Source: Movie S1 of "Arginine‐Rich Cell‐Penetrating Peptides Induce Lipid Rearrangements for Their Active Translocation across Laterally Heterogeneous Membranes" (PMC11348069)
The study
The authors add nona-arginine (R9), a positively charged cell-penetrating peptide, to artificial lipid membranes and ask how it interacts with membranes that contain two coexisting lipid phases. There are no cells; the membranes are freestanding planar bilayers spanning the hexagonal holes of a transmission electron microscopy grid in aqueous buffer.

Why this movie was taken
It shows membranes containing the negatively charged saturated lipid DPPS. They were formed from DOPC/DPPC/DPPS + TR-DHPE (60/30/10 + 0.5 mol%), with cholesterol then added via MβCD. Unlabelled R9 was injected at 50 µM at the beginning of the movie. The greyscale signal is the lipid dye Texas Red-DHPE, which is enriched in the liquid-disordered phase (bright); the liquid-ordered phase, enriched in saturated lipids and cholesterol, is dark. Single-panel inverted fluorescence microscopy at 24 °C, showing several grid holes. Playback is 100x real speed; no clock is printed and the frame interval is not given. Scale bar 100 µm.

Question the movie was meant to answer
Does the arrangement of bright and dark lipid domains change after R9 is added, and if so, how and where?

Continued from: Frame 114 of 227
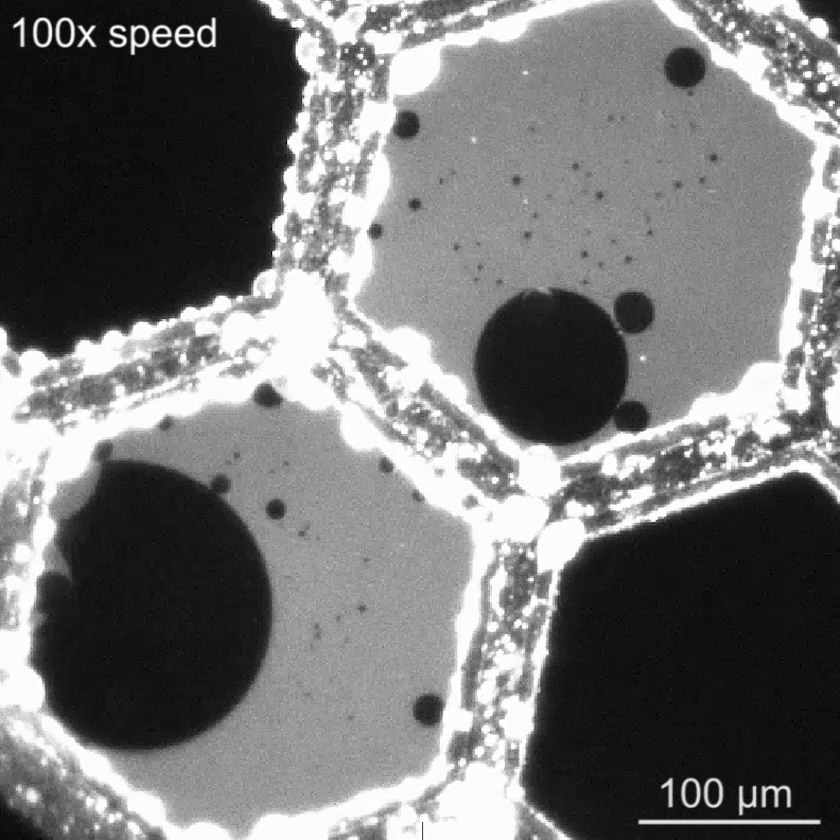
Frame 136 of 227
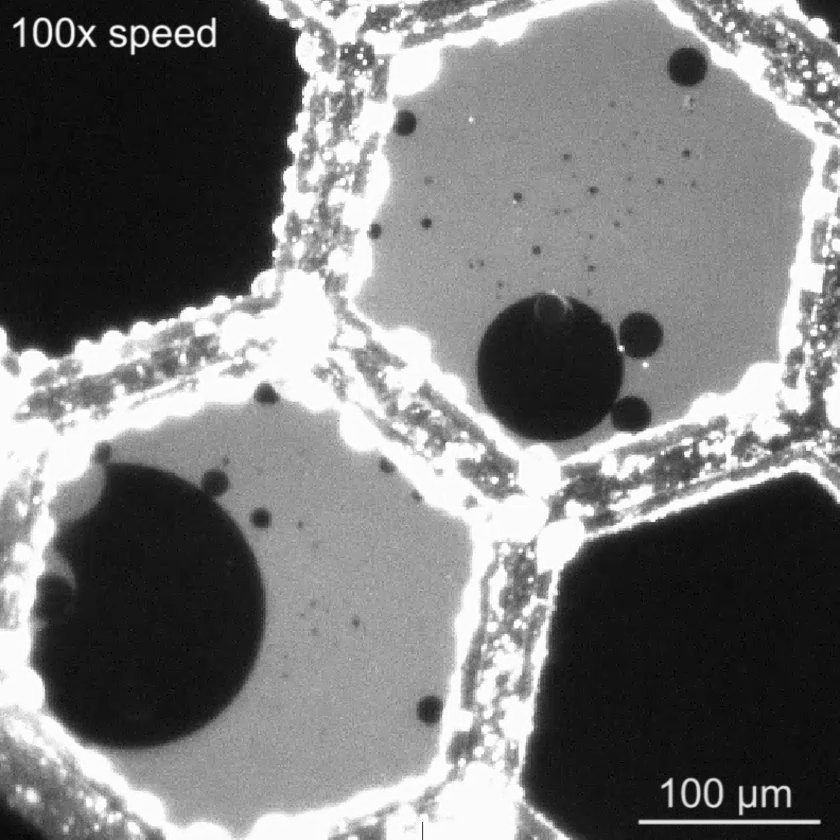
The large ordered domains keep losing lipid, and the membrane at their boundaries now develops a new state. The dye-rich seam at the upper domain's inner-facing edge grows steadily into a lasting, partly outlined round patch roughly 15–20 µm across. A similar dim, capped patch becomes clearer at the lower domain's rim side, close to where the former island met the rim, so it may be that island's inclusion. Their interiors sit only about 10–15% of the way from ordered to disordered brightness. One ordered leaflet facing one disordered leaflet should look roughly half bright, so an ordered phase of different composition, or membrane bulging or folding out of plane, fits better. R9 bound to DPPS could promote either, but neither is shown here.

Meanwhile the upper domain shrinks from about 85 to 81 µm, and disordered phase now separates most of it from the rim. Its larger neighbour grows to about 25 µm while sliding 13 µm along its edge, still unfused, and the one at the rim reaches about 22 µm. An edge domain in the lower membrane also enlarges, whereas the old rim domains shrink slightly, which supports local lipid transfer. Fine domains become sparser.

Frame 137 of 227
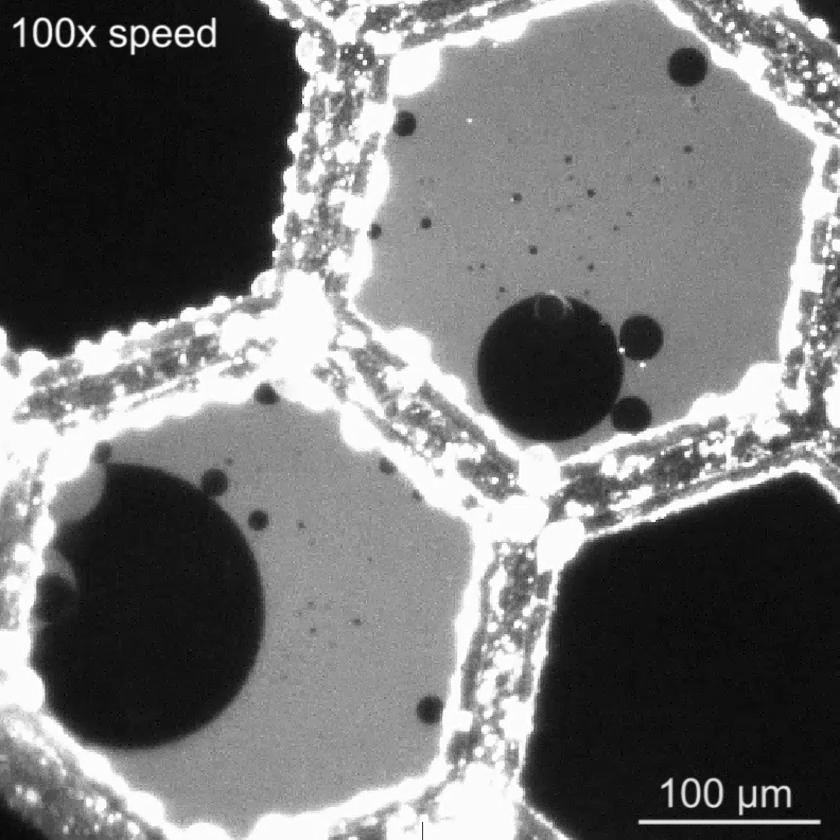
The membranes keep their arrangement, and the visible change is short-range motion of ordered domains through the disordered fluid. In the lower membrane, the free domain closest to the large one moves about 2 µm toward it but is still separated by a strip of disordered phase. The domain already at that edge hardly moves and stays distinct. In the upper membrane, the larger neighbour slides roughly 2 µm along the big domain's edge, again unfused, so contact still does not lead quickly to merging.

Fine domains in both membranes step about 1–3 µm in mixed directions, even when close together, which looks more like diffusion than shared flow over this interval.

The dye-outlined patch at the upper large domain's edge persists in place. Its outline and interior look slightly different, but the change is too small to tell bending from mismatched leaflets or trapped disordered lipid. No large-domain diameter changes measurably, so lipid loss remains unresolved here.

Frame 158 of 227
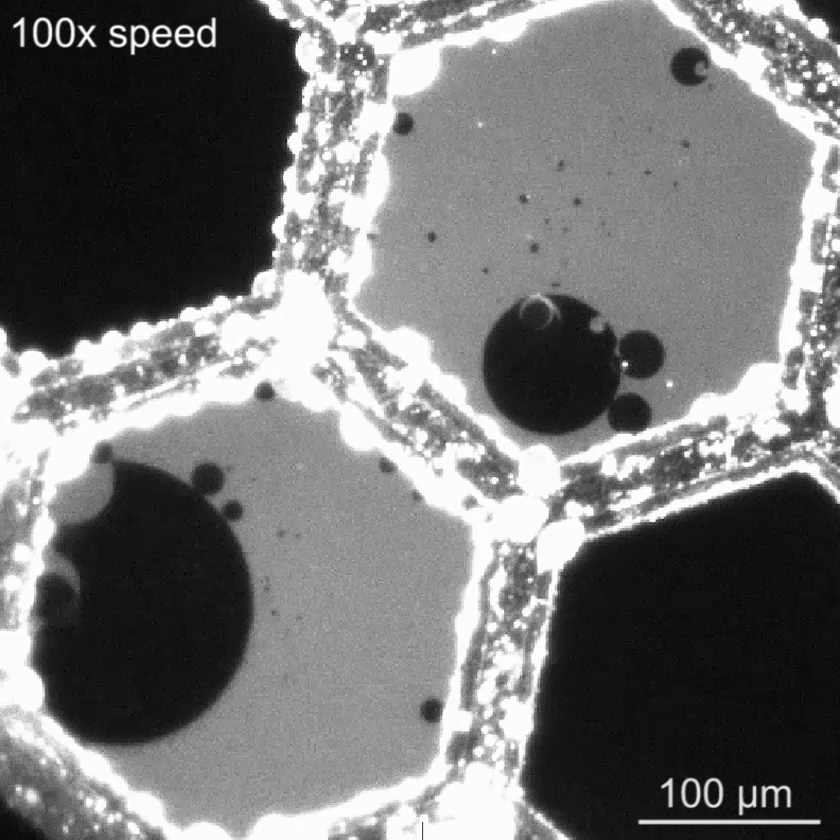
The large ordered domains keep giving up lipid, and more dye-rich structures now open at ordered-phase edges. The upper domain falls from about 81 to 77 µm, and the lower one's free edge retreats about 8 µm. Their close neighbours enlarge (one from about 15 to 18 µm), while an old domain at the upper membrane's side rim shrinks from about 13 to 8 µm, again favouring local transfer.

In the upper domain, the dye-outlined patch moves about 8 µm along and inward, becoming a clearer ring around a dark centre. Its arc grows about 1.3 times as bright as the disordered membrane, so it probably includes extra stacked or folded membrane. Two other structures match disordered brightness instead. A notch in the upper domain's edge deepens and closes over, trapping a pocket that grows to about 9 µm. Late on, a drifting pair, one bright speck and one small dark domain, reaches a large rim domain, and a disordered pocket with a dark inclusion opens at the point of contact. These two look like outside disordered lipid taken in through the edge. The lower disordered bay also widens.

In the lower membrane, a free ordered domain steadily approaches the large one by about 15 µm, and fine spots drift the same way, suggesting flow toward the retreating edge. No fusion is visible, even where neighbours crowd together.

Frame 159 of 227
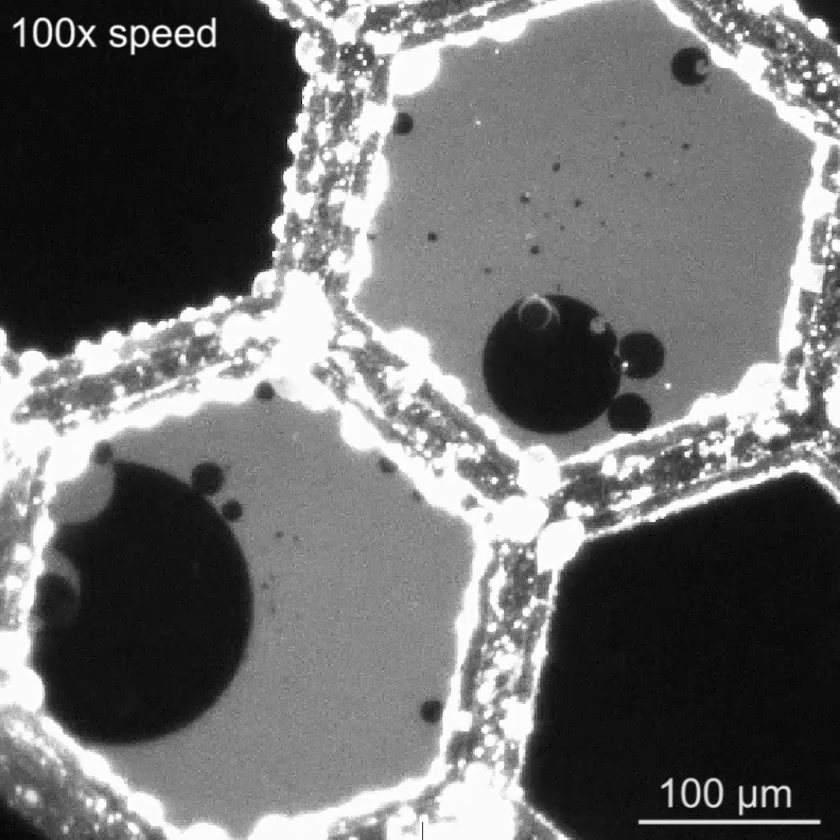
The membranes hold their arrangement, and the only clear change is short-range motion of small ordered domains in the disordered fluid. In the lower membrane, the fine spots facing the large domain each step about 1-2 µm, most with a slight shift toward it. This weakly agrees with the inward flow I proposed, although steps this small could also be diffusion. In the upper membrane, most fine domains move about 1 µm or less, and one moves roughly 2-3 µm on its own path, which looks more like diffusion.

The ordered domains crowded against the two large ones stay in place and unfused, so close contact still does not lead promptly to merging.

The dye-outlined ring inside the upper large domain persists and shifts about 1-2 µm. It therefore remains a lasting structure; its bright arc favours extra membrane, but its form does not show whether that is a fold, a bud or an attached vesicle. No large domain changes measurably in size, so lipid loss is too slow to resolve here.

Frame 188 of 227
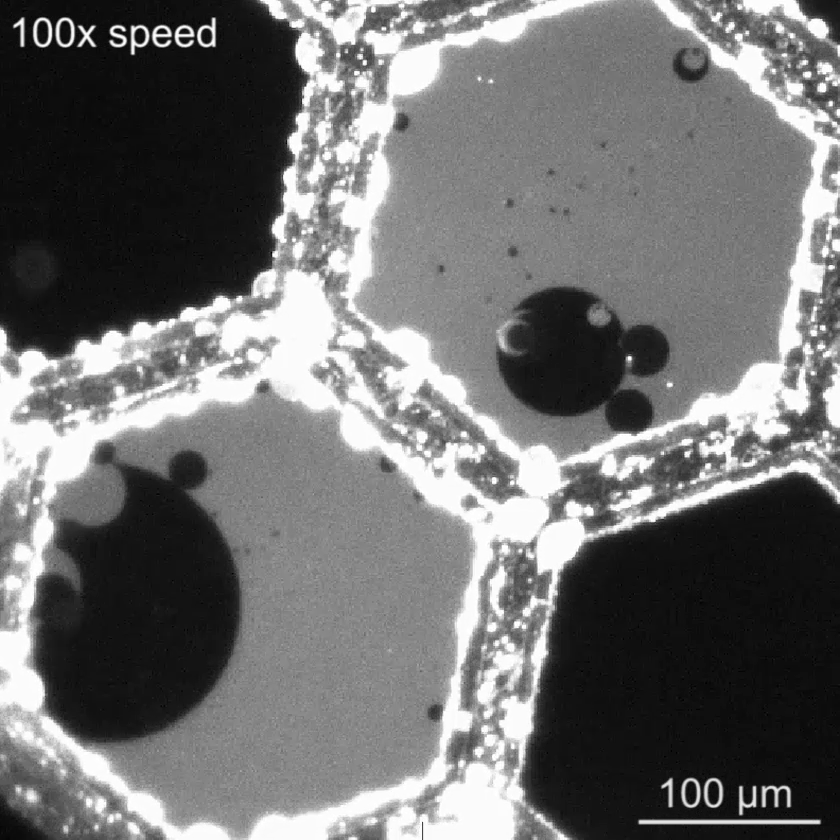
An ordered domain in the lower membrane now fuses with the large one. The free domain, about 12 µm across, reaches the large domain's edge while touching a 21 µm neighbour as well. About four-fifths through the interval it disappears within one frame, and the large domain's edge bulges at that spot before rounding off. The neighbour keeps its size and stays separate. Line tension therefore still drives coalescence, and any R9- or DPPS-related barrier depends on the pair. The domain that fused is the shrunken remnant of an original rim domain, whereas the neighbour formed after the change began; the two kinds may differ in lipid or bound R9, although one case cannot prove it.

The large domains keep losing ordered lipid: the upper one falls from about 77 to 72 µm and the lower one's free edge retreats about 7 µm. The upper domain's neighbours gain about 2 µm each and the lower one's about 3–4 µm, while an old rim domain shrinks from about 12 to 6 µm and fine spots near the lower domain thin out.

Dye-rich structures also enlarge: the lower bay spreads inward, the upper domain's trapped pocket reaches about 13 µm, and the rim domain becomes a clearer ring around its own. The first ring drifts about 16 µm toward the edge, and its arc becomes about 1.5 times as bright as the disordered membrane, strengthening the case for extra membrane there. What drives it is not shown.

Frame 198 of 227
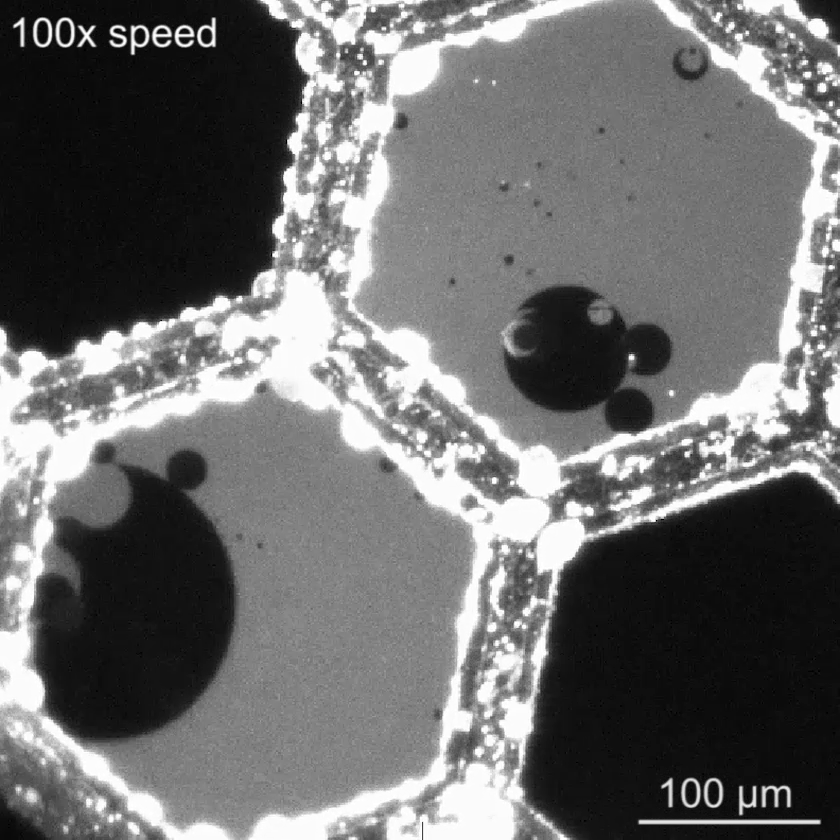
The large ordered domains go on losing lipid slowly, and contact with their neighbours leads to no further fusion. The upper domain falls from about 72 to 70 µm, and the lower one's free edge retreats about 4 µm. The neighbours gain at most about 1 µm each, so lipid is probably again also leaving for the disordered phase or border. A small rim domain in the lower membrane all but disappears, although it may be slipping under the border.

Beside the lower large domain, three fine spots become two; fusion, absorption by the large domain and dissolution are all possible. In the upper membrane, fine domains move about 5–9 µm, with close neighbours sharing directions, which fits slow circulation.

The upper domain's edge retreats onto its first dye-outlined ring, which now protrudes slightly past it. With an arc about 1.6 times as bright as the disordered membrane, the ring is more likely folded, budded or attached membrane than simply enclosed disordered lipid. The lower bay also widens by a few µm.

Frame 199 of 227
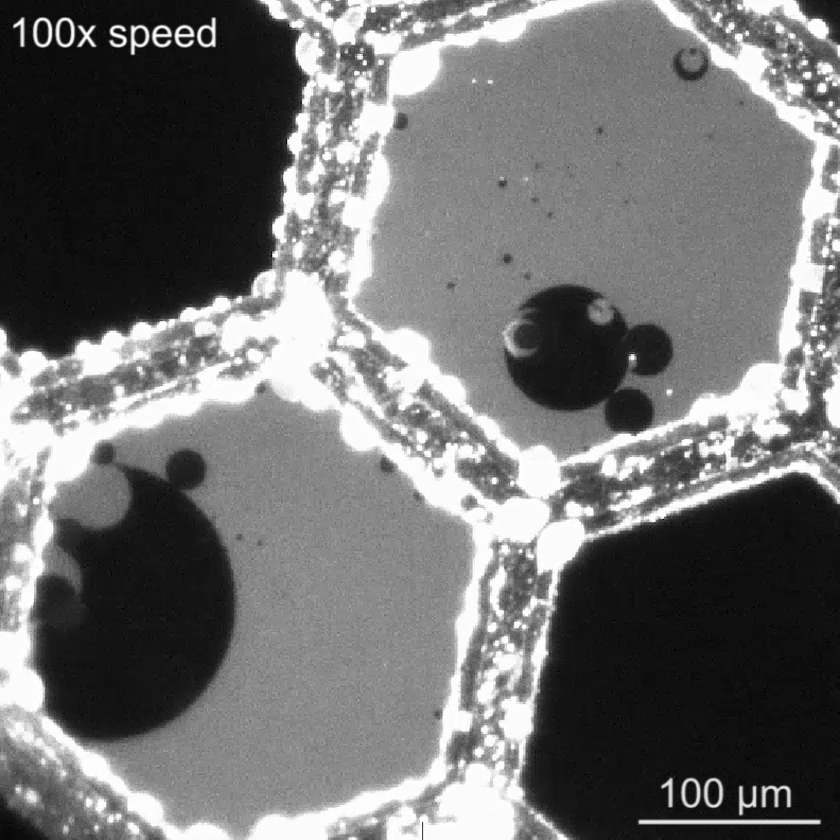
The membranes keep their arrangement, and the visible change is short-range motion of fine ordered domains through the still-fluid disordered phase. In the upper membrane these domains step about 1–3 µm. Two neighbours on the side away from the dye-outlined ring move together, but others close to each other go different ways, so this interval fits diffusion with perhaps a little shared flow. In the lower membrane, one of the two spots facing the large domain moves roughly 1–2 µm while its partner barely shifts. Both survive, so neither is absorbed or dissolved here.

The lower large domain's remaining neighbour stays round and separate from it, and the upper domain's two neighbours also remain unfused, so whatever delays fusion still holds for these pairs. The bright-edged ring still sits at the upper domain's edge with little change, so its exact form stays unresolved. No large domain shrinks measurably, which shows only that lipid loss is too slow to detect in one interval.

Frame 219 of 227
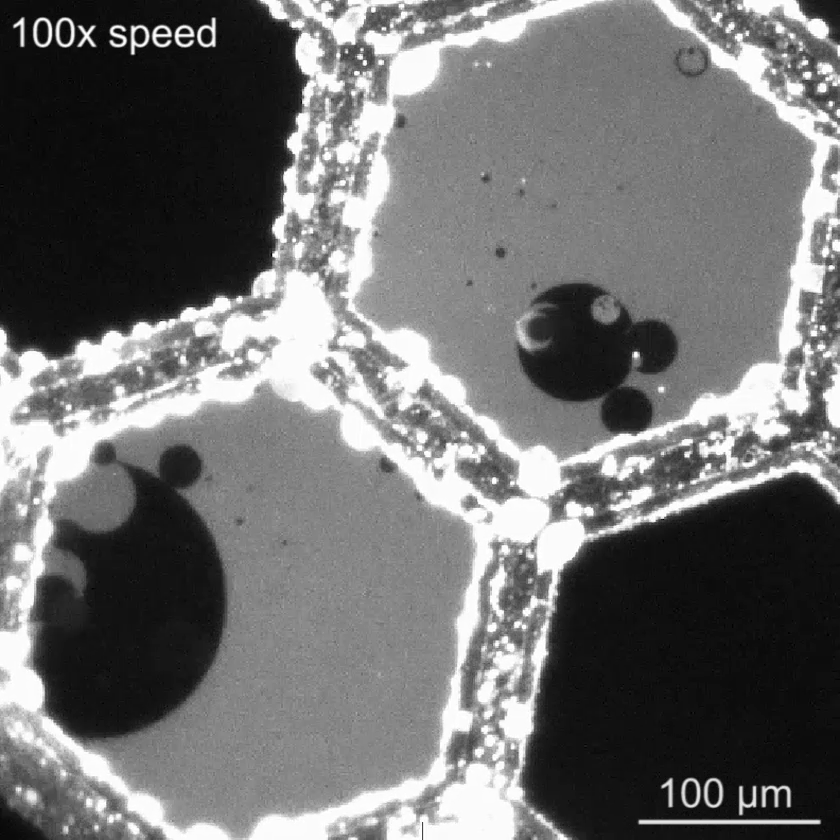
A rim domain in the upper membrane loses its ordered phase from both sides. Its enclosed dye-rich pocket expands gradually while its outer edge draws in, until only a thin dark ring remains, about 16–18 µm across, with an interior as bright as the surrounding disordered phase. This matching intensity favours an in-plane disordered interior over a bud here. Line tension cannot simply collapse such a ring, because the disordered lipid it encloses has nowhere to go in the plane; the thinning therefore points to loss of ordered lipid. A small dark domain persists just inside the ring, on the side facing the border.

Elsewhere, slow loss continues: the upper large domain falls from about 70 to 66 µm and the lower free edge retreats about 5 µm, while their neighbours gain about 1–2 µm each and stay unfused. The first dye-outlined ring moves inward with the retreating edge and becomes a streaked crescent, weakening my argument from its protrusion, but its arc remains well brighter than the disordered membrane.

Fine domains thin out in the upper membrane, some moving about 10 µm in opposing directions, as circulation would produce. In the lower membrane, a close pair draws together, but its final positions do not distinguish fusion from separation.

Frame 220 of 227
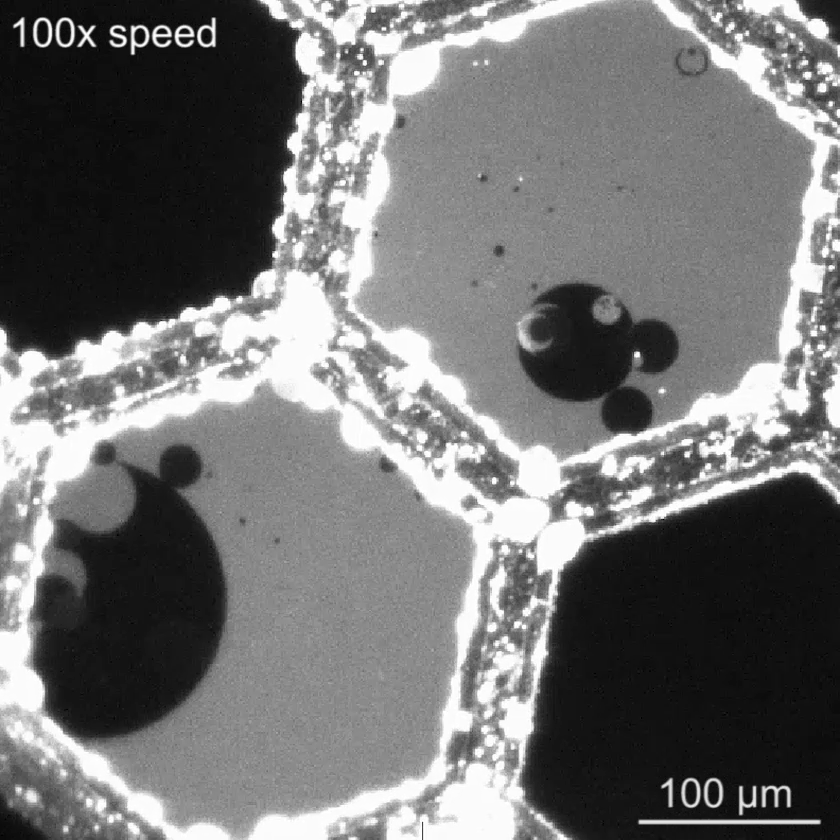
The membranes keep their arrangement, and the visible change is short-range motion of fine ordered domains through the still-fluid disordered phase. In the lower membrane, two free domains approach each other: one steps about 4 µm toward the large domain and the other about 1–2 µm the opposite way, though more than 20 µm still separates them. In the upper membrane, fine domains move about 1–3 µm in mixed directions, even between neighbours. This interval looks more like diffusion than shared flow.

The thin ordered ring at the upper rim survives with an uneven outline and keeps its width, as expected while it still encloses disordered lipid. The dye-rich crescent in the upper large domain stays at its edge and looks slightly more curled around its dark centre, which could be rotation, flow or a small shift out of plane.

The large domains and their unfused neighbours do not change measurably in size, so lipid loss is unresolved here.

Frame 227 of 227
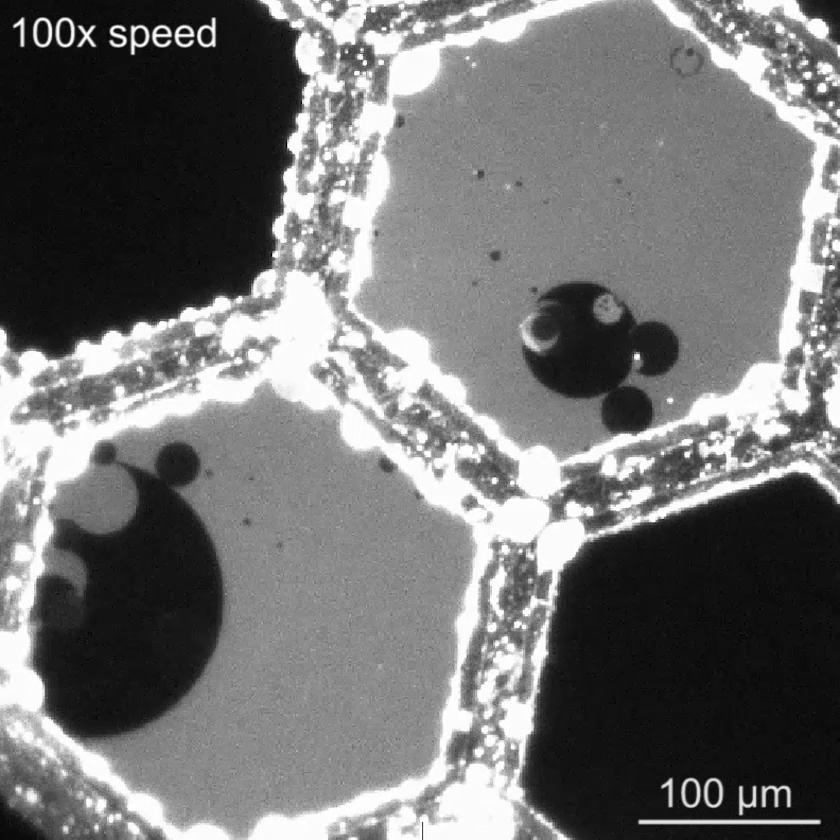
The thin ordered ring at the upper membrane's rim is now breaking up. It fades while staying a nearly continuous outline, opens on the side facing the border, and in the last frame is faint, gapped and partly beaded, about 16–17 µm across; that final state rests on a single frame. Steady loss of ordered lipid has probably thinned it until edge fluctuations could cut through. The small ordered domain just inside it stays dark throughout, so an old domain again fades beside a more durable small one. This supports an in-plane disordered interior. The bright pocket in the upper large domain also contains clearer dark specks, perhaps small ordered domains within disordered lipid.

Slow loss continues: the upper large domain falls from about 66 to 64 µm and the lower free edge retreats about 2 µm, while their neighbours barely gain and stay unfused.

Over the whole movie, nearly all the original ordered domains shrank, at the rim as well as the two large ones, while small ones formed, mostly outside them, and then partly coarsened or disappeared. This is consistent with R9 acting on DPPS-containing phases, but only a peptide-free control could exclude light damage.

